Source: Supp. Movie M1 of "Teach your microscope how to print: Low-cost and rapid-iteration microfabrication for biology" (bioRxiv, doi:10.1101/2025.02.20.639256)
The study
The authors use a fluorescence microscope with a digital micromirror device to project UV patterns onto 3D-printing resin, cast the resulting moulds in the silicone PDMS, and try the products in several biological applications, including textured surfaces for cultured cells.

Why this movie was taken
It belongs to the surface-topography application. REF52 fibroblasts, a rat cell line, were seeded on a thin PDMS layer on a coverslip, imprinted with round pits 1 µm in diameter. The cells express lifeact::mNeonGreen, a fluorescent marker of F-actin. There is one panel, a live confocal recording in a single z-slice, shown in greyscale on a light background; darker appears to mean more marker signal (inverted display, not stated in the paper). The pits themselves are not labelled. The printed clock runs from 00m00s to 09m52s over 16 frames, so about 39 s apart if evenly spaced; the bar under the clock grows with time. Scale bar 20 µm.

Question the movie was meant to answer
How is F-actin distributed in a fibroblast on a surface with 1 µm pits, and does this change over time?

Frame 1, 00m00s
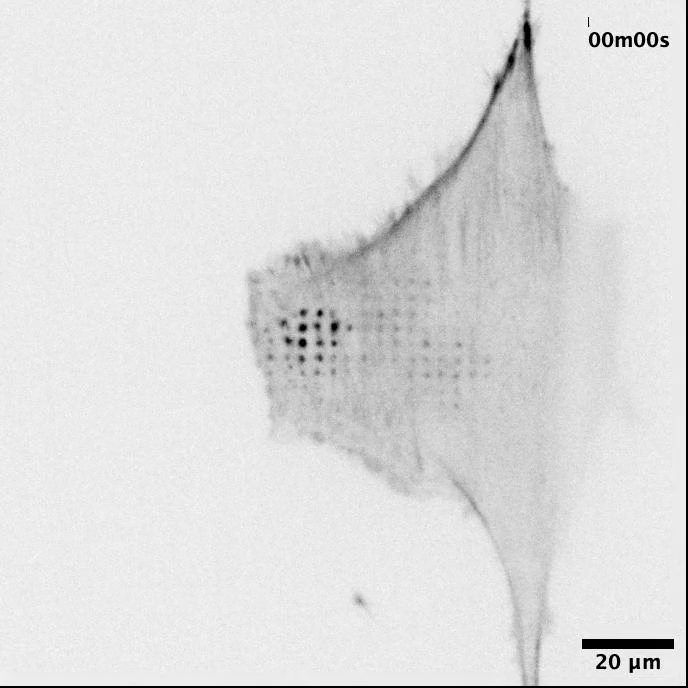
A REF52 fibroblast grips its substrate through integrin adhesions and pulls on them with actomyosin bundles, while branched actin assembly pushes the membrane out at protruding edges. Lifeact reports where F-actin is concentrated, and the experiment asks whether 1 µm pits under the cell reorganise that actin, and how stably.

This cell is stretched between two tapered ends, with a broad lamella spread to one side. A thick actin bundle lines the concave edge leading to one tip, where F-actin is densest; such arcs typically carry tension between anchored points. Fainter parallel fibres run through the body toward the same tip. The lamella's outer margin is ruffled and lacks a thick bundle, so it is probably the more dynamic edge, though one frame cannot show that.

Within the lamella, F-actin forms dots on a square lattice about 3–3.5 µm apart, a regularity that strongly suggests the unlabelled pits dictate their position. About a dozen near the outer margin are intense, while many deeper in the cell are faint. The cell therefore seems to respond to pits locally. Curved membrane recruits actin nucleators in other cells, which could explain this; podosome-like adhesions are another possibility. Membrane dipping into a pit could add signal in this single slice, but neighbouring pits differ too much for geometry alone to be an easy explanation.

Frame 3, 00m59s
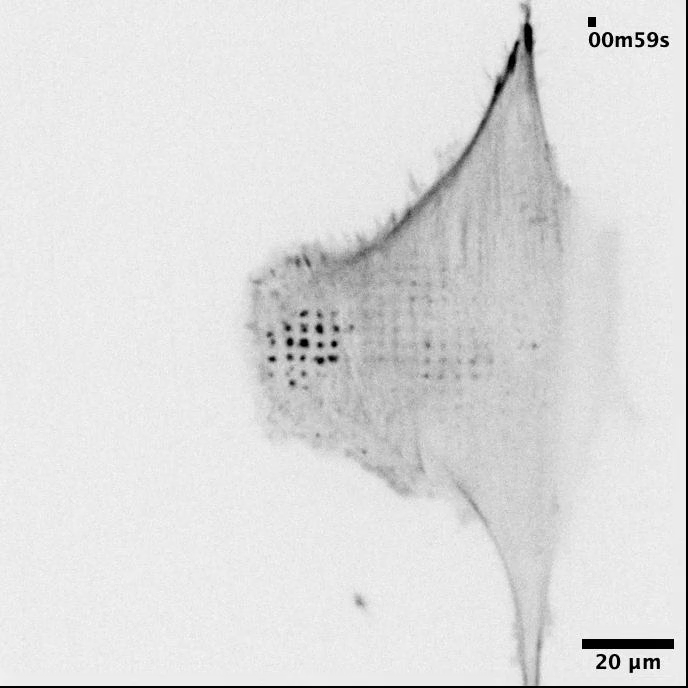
The cell assembles and dismantles F-actin pit by pit, on a timescale of tens of seconds. Along the inner border of the intense cluster, one dot rises from faint to strong by 29 s and is faint again by 59 s, while its neighbour on the outer side loses about 40% of its initial signal. Meanwhile pits nearer the lamella's margin, and others right along the cluster's lower side, gain F-actin, so the number of strongly loaded pits grows by nearly half. Most dots stay on lattice positions, so what changes is how much actin each site holds. A few lie between positions, including a new strong dot at the lower side, so actin can also collect off the pits or on an irregularity of the imprint.

Neighbours change in opposite directions, which argues against focus drift or fixed pit geometry as the main cause, although a small rise across the whole cell at 29 s may flatter the early gains. Each pit probably triggers local bursts of actin nucleation, perhaps through curvature-sensing proteins and Arp2/3, followed by disassembly. The fastest burst is brief for a typical podosome, though this does not exclude podosome-like sites.

The concave bundle barely changes, so the tension-bearing frame holds while the pit-associated actin turns over. The outer margin is less still: by 59 s a thin sheet spreads about 2 µm beyond it.

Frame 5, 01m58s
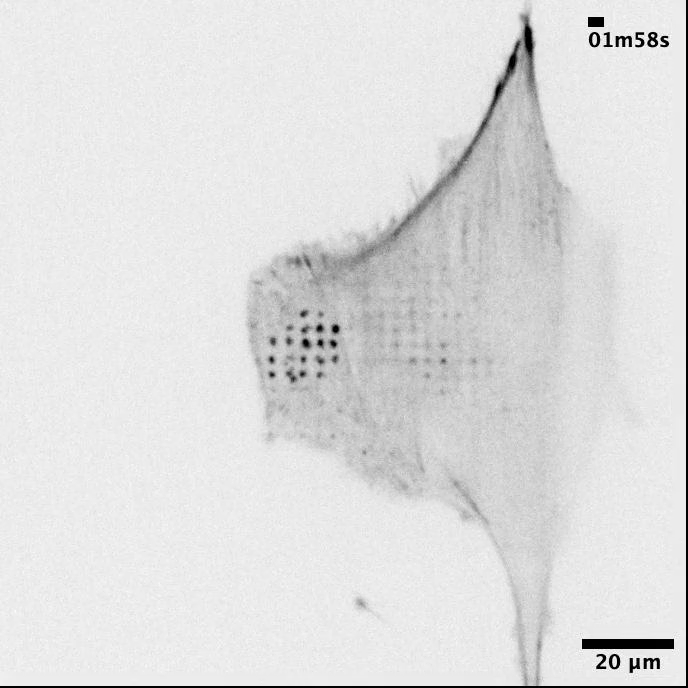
The cell keeps redistributing F-actin among its pits, so the cluster persists while its members change. In the column one step in from the outermost, the upper three pits together lose about half of their F-actin, mostly in the last 30 s, while the outermost pit on the row below gains steadily. A pit at the inner border also intensifies to become one of the strongest, almost entirely in the last 30 s. Actin therefore assembles at both the outer and the inner borders of the patch.

Some sites depart from single round dots: on the lower side, the off-lattice spot strengthens by 01m28s, then weakens and breaks into smaller puncta. Actin probably assembles on part of a pit's wall or rim, and disassembles in pieces.

Fainter pits deeper in the cell also exchange signal, so turnover is not confined to the lamella. The thin sheet beyond the outer margin withdraws by 1–2 µm, leaving a smoother edge, while the denser lamella behind it does not move. Meanwhile a small sheet spreads beyond the concave bundle, probably by branched actin assembly; the bundle itself holds.

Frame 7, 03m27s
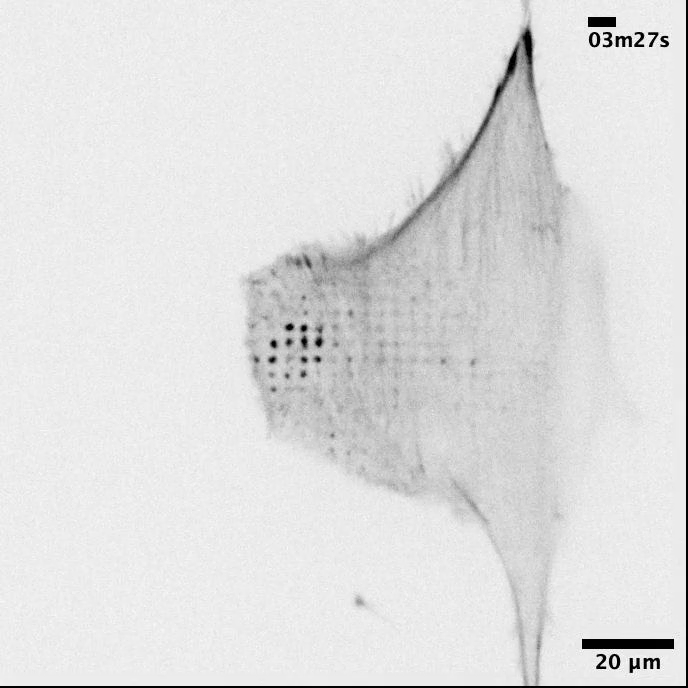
The cell moves its F-actin-rich patch toward the lamella's outer margin by emptying pits on the inner border and loading outer ones; the patch's weight shifts outward by just over 1 µm. The innermost strong column is weakening by 02m28s and is barely marked by 03m27s. Its neighbour at the top of the patch peaks at 02m28s, then loses more than half of its actin. Meanwhile, a pit in the second column from the outside climbs steadily to become one of the strongest, and pits gain actin at the very edge and below. The inner-border pit that intensified earlier had been loaded since the start, so it shows lasting occupancy ended by emptying within a minute, rather than one brief burst.

A thin sheet pushes out 2–3 µm by 02m28s and has mostly withdrawn by 03m27s. Protrusive signalling, perhaps Rac–Arp2/3, may favour loading near this edge, but the link is only a guess. Deeper pits show more faint actin, partly filling the former gap, so the cell senses pits more widely than the strong patch suggests.

Beyond the concave bundle, the small sheet shrinks, leaving thin spikes, either retraction fibres or filopodia; the bundle holds. The dense F-actin at the cell's upper tip, however, has drawn back about 1.5 µm by 03m27s, the first sign that this anchored end is yielding.

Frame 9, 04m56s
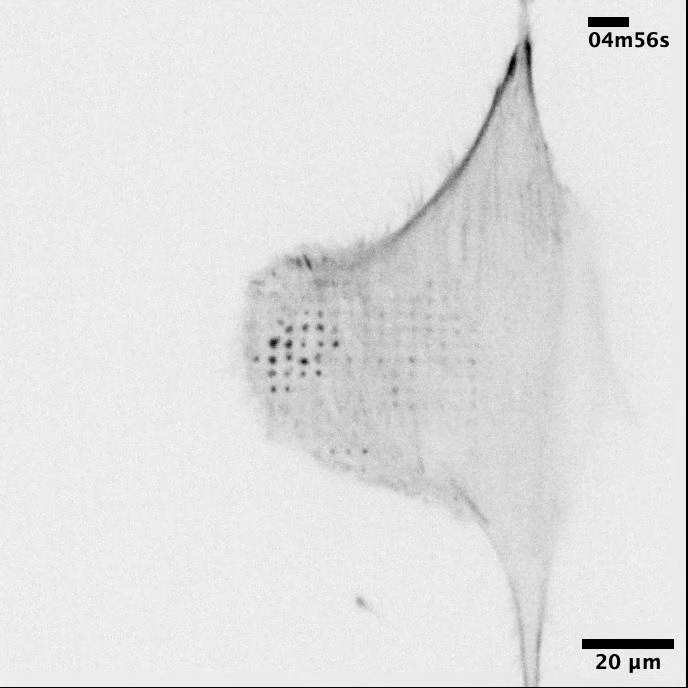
The cell goes on shifting its pit-associated F-actin outward, while keeping about the same number of pits loaded. The third column loses about half of its signal, more than the cell as a whole, with strong pits at the top and centre weakening, whereas the outer column holds its level and fills downward. The inner side is not simply abandoned: by 03m57s a pit one column beyond the inner border reloads and remains strong at 04m56s, so that gain lasts about a minute. One outer pit grows large and irregular, probably because actin extends along its rim or an adjoining membrane fold.

A thin sheet appears beyond the outer margin at 03m57s; by 04m56s the angular corner has rounded and the denser edge holds 1–2 µm ahead of where it stood, so this protrusion, unlike the earlier ones, is largely kept. Pits near the lower edge also gain actin, forming a row of three.

The concave bundle keeps its shape and dims with the rest of the cell, while the dense F-actin at the upper tip recedes about another 2 µm. Bleaching or slight focus drift may exaggerate losses, so the pits gaining signal are stronger evidence for local assembly.

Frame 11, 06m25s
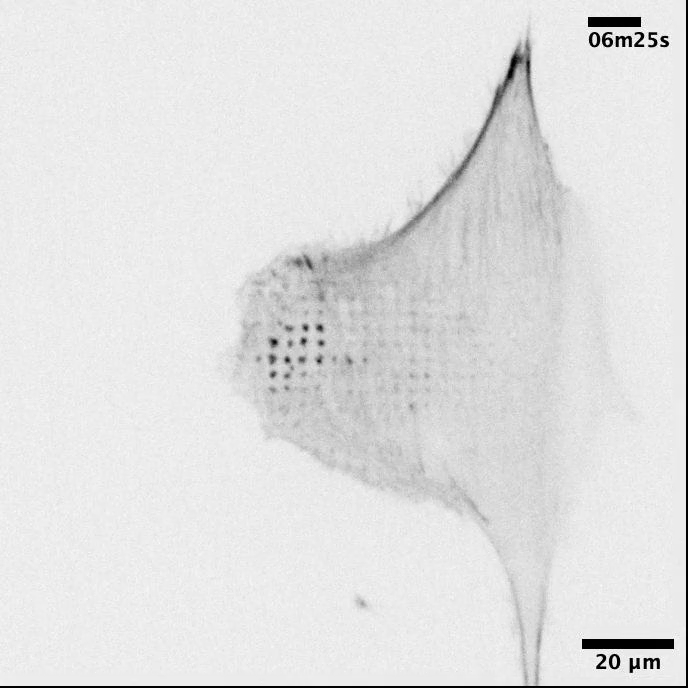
The cell keeps rewriting which pits hold F-actin, and it is also losing its narrow upper process. The inner-border pit that stayed strong for about a minute has lost over half its signal by 05m26s and is empty by 06m25s, and the row of three near the lower edge fades over the whole interval. The irregular outer site becomes compact by 05m26s, while the upper pits of the third and fourth columns strengthen by 06m25s. From 05m26s, F-actin also appears farther inward along one row, so assembly can start well behind the main patch. These differing time courses fit separately timed nucleation and disassembly better than one spreading wave.

The outer margin advances about 2 µm along its middle and lower part and sends a fainter sheet farther out there, renewing protrusion probably driven by Arp2/3; its upper corner moves less.

Beyond the dense upper tip, the faint process disappears between 05m26s and 06m25s and leaves thin spikes, probably from adhesion release and retraction, though it may have left the focal plane. The dense F-actin on the tip's edge away from the concave bundle keeps receding, whereas the bundle's own end hardly shifts, so the cell is giving up the apex before its main tension-bearing arc.

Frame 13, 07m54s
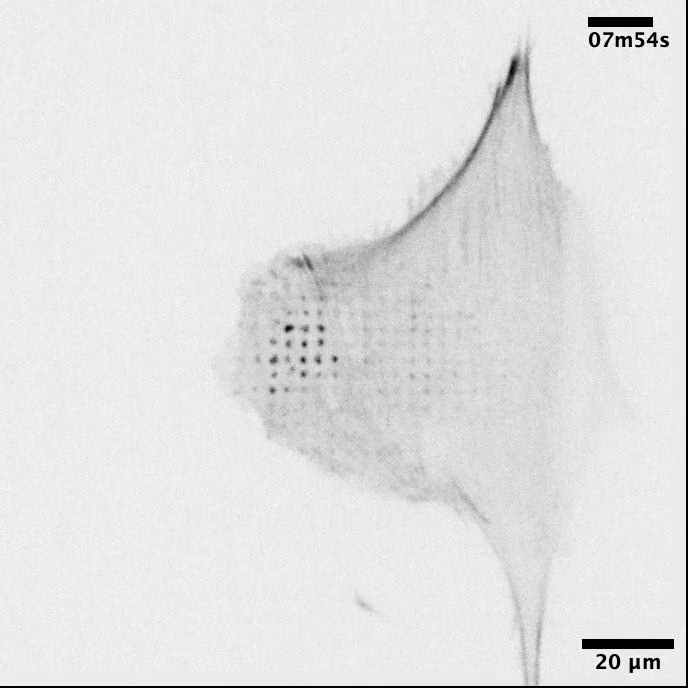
The cell keeps the F-actin-rich patch in place while shifting which pits dominate it. Along the outer column, the strongest upper pit declines by 06m55s while the site below intensifies; by 07m54s that site has weakened too, and a pit lower in the column has gained actin. The second column's top pit becomes the strongest, and lower pits of the third column, which had faded by 06m55s, refill. The deeper inward burst along one row is mostly gone within 30 s, but a pit just beyond the inner border later loads strongly. These separate timings still favour local nucleation and disassembly.

The outer sheet partly withdraws by 06m55s, then extends 3–4 µm by 07m54s. Faint lattice dots appear just behind the sheet's base, in newly covered ground, so recently advanced lamella probably engages pits with little F-actin; the thin sheet itself shows none clearly.

Beyond the concave bundle, thin membrane now spans some of the spikes, so this edge is protruding again and not all the spikes need be passive retraction fibres. Most of the arc holds, but its dense upper end now recedes nearly 2 µm, and the F-actin on the tip's other edge thins out faster than the cell fades.

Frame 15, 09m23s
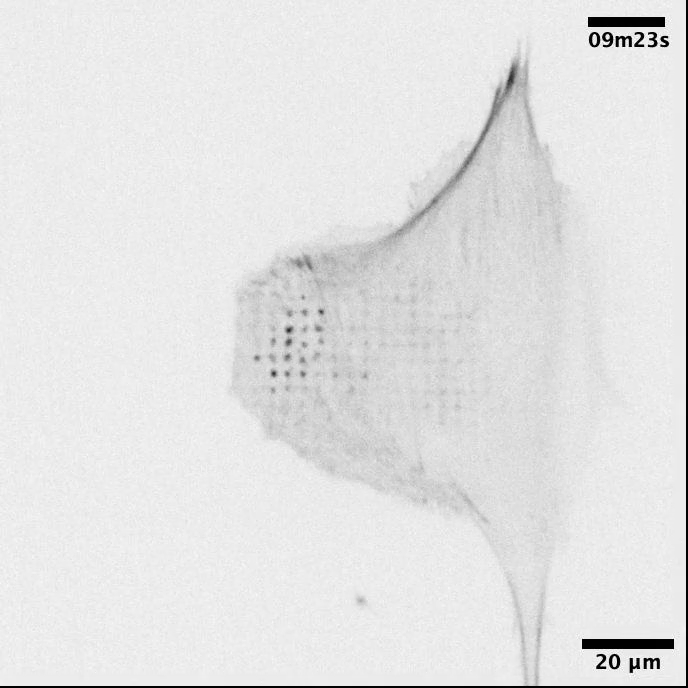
The cell keeps trading F-actin among its pits, but individual sites behave very differently. The second column's top strong pit stays dominant for the full 90 s, while the pit below it empties by 08m23s and is strong again by 09m23s. By contrast, the pit beyond the inner border loses about half its actin by 08m23s as its outer neighbour peaks, and both have largely faded a minute later. That outer neighbour had been loaded for most of the movie, so long occupancy can end quickly. Lasting sites with strong fluctuations keep podosome-like structures possible; only the sites that fill and empty once within a minute resemble single nucleation bursts.

The outer sheet withdraws by 08m23s, leaving a nearly straight margin that then holds. Two pits just outside the patch strengthen as or after it withdraws, one briefly at 08m23s and one by 09m23s, which weakens my guess that protrusion directly drives loading.

Protrusion now favours the concave side: a thin sheet, probably built by Arp2/3, spreads 2–3 µm beyond the bundle and fills between former spikes. The bundle's dense upper end recedes about another 1.5 µm, consistent with continued slow retraction; it dims only about as much as the whole cell, so bleaching explains most of that dimming.

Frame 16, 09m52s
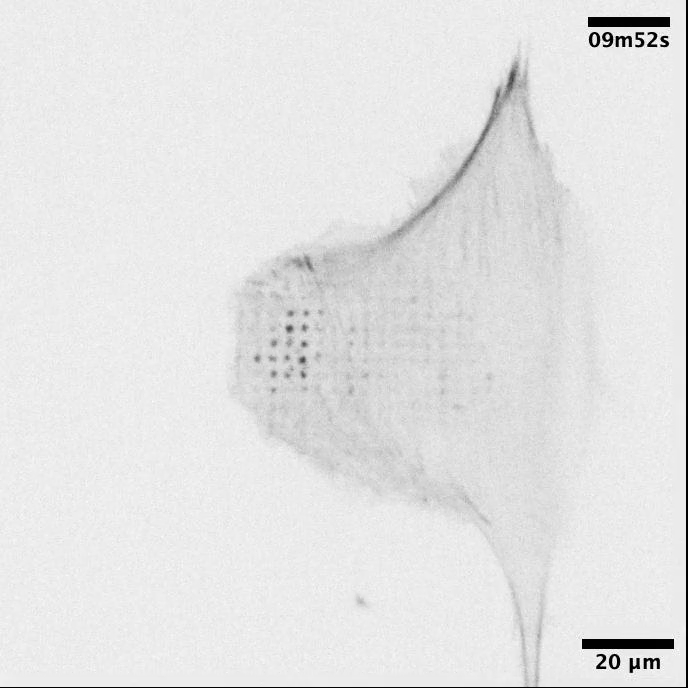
The cell moves F-actin between neighbouring columns of pits within one 30 s step. The third column loads along four consecutive pits, one of which becomes among the strongest in the patch, while the upper pits of the fourth column, at the inner border, lose most of theirs. This partly qualifies my emphasis on separate timing: adjacent pits can change together, perhaps through a shared regional signal or competition for nucleators, though one interval cannot show a wave.

Single sites still differ. The top strong pit of the second column remains strong, as it has in every frame since about 30 s into the movie, whereas the one below it fades right after its gain. The strong lower pit of the outer column also weakens, and deep in the cell one pit gains faint actin as a nearby group fades.

The outer margin and concave bundle hold, and the sheet beyond the bundle is kept. Over ten minutes, then, pits mostly set where F-actin can collect, and the cell's changing local state probably decides which ones fill and for how long.

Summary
A fibroblast keeps its shape through actomyosin bundles under tension, and extends its edges by assembling branched actin. In this cell F-actin also collects at lattice sites about 3.4 µm apart, most likely the pits. From 00m00s the strongest sites form a patch of about a dozen in the lamella, soon about twenty, while many deeper sites hold little. The patch persists to 09m52s, but its weight shifts: the inner columns dominate at 01m58s, the outer columns gain by 04m56s, and the third column strengthens again by 09m52s. Some sites fill and empty within a minute; several others stay loaded in nearly every frame for eight to ten minutes while their signal fluctuates two- to threefold. Local nucleation and disassembly probably cause this, though no nucleator was imaged.

The outer margin protrudes and withdraws repeatedly, with a sheet far out at 07m54s, and ends 3–7 µm ahead. At the upper tip, retraction begins by 03m27s: the dense F-actin at the apex recedes and is largely lost, the process beyond it disappears by 06m25s, and the concave bundle's dense end then draws back about 5 µm, while the rest of the arc holds.

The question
F-actin is distributed as bundles, edge sheets and lattice dots, with the dots strongest in one lamellar patch. This changes over time: most dots keep their positions while their F-actin content rises and falls within tens of seconds to minutes. Comparing 00m00s, 01m58s, 04m56s and 09m52s shows this best, because neighbouring sites change in opposite directions, which neither bleaching (the cell's signal falls by nearly half) nor uniform focus drift would produce.

The movie answers the descriptive question clearly for this cell. It answers only partly whether the pits cause the pattern: they are unlabelled, no flat control is shown, a few spots lie between lattice positions, and one z-slice cannot separate new actin from membrane dipping into a pit.

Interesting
1. Strong loading stays in the lamella, although faint dots reach far into the body and three lower-edge sites load briefly around 04m56s. The cell may permit assembly regionally, through Rac signalling or closer membrane contact. I am confident of the pattern, not the cause. Label the pits and membrane, take z-stacks, and activate Rac locally with light.

2. Brief sites coexist with sites that stay occupied almost throughout, and neighbours sometimes exchange signal or change together. Brief bursts and longer podosome-like sites may coexist; podosomes in immune cells oscillate, with wave-like coordination within clusters (PMC10202956). Curvature could act at two places: FBP17 senses high membrane curvature and promotes actin nucleation on nanostructures (PMC12864879), which might suit a pit's rim, while IRSp53 senses the negative curvature inside tubes (PMC4634128), which might suit membrane pushed into a pit. I am fairly sure of the timing but unsure of site identity, and gaps of up to a minute could hide brief emptying. Image faster with Arp2/3, FBP17, IRSp53, vinculin and cortactin markers, inhibit Arp2/3 with CK-666, and test correlations between neighbours.

3. Faint lines seem to join deeper dots along columns and, more weakly, rows, in most of the movie. They could be actin cables linking sites, as between podosomes, or membrane draped over the relief. My confidence is low, given the weak signal. Super-resolution imaging of phalloidin and myosin II, alongside a membrane marker, would distinguish these.

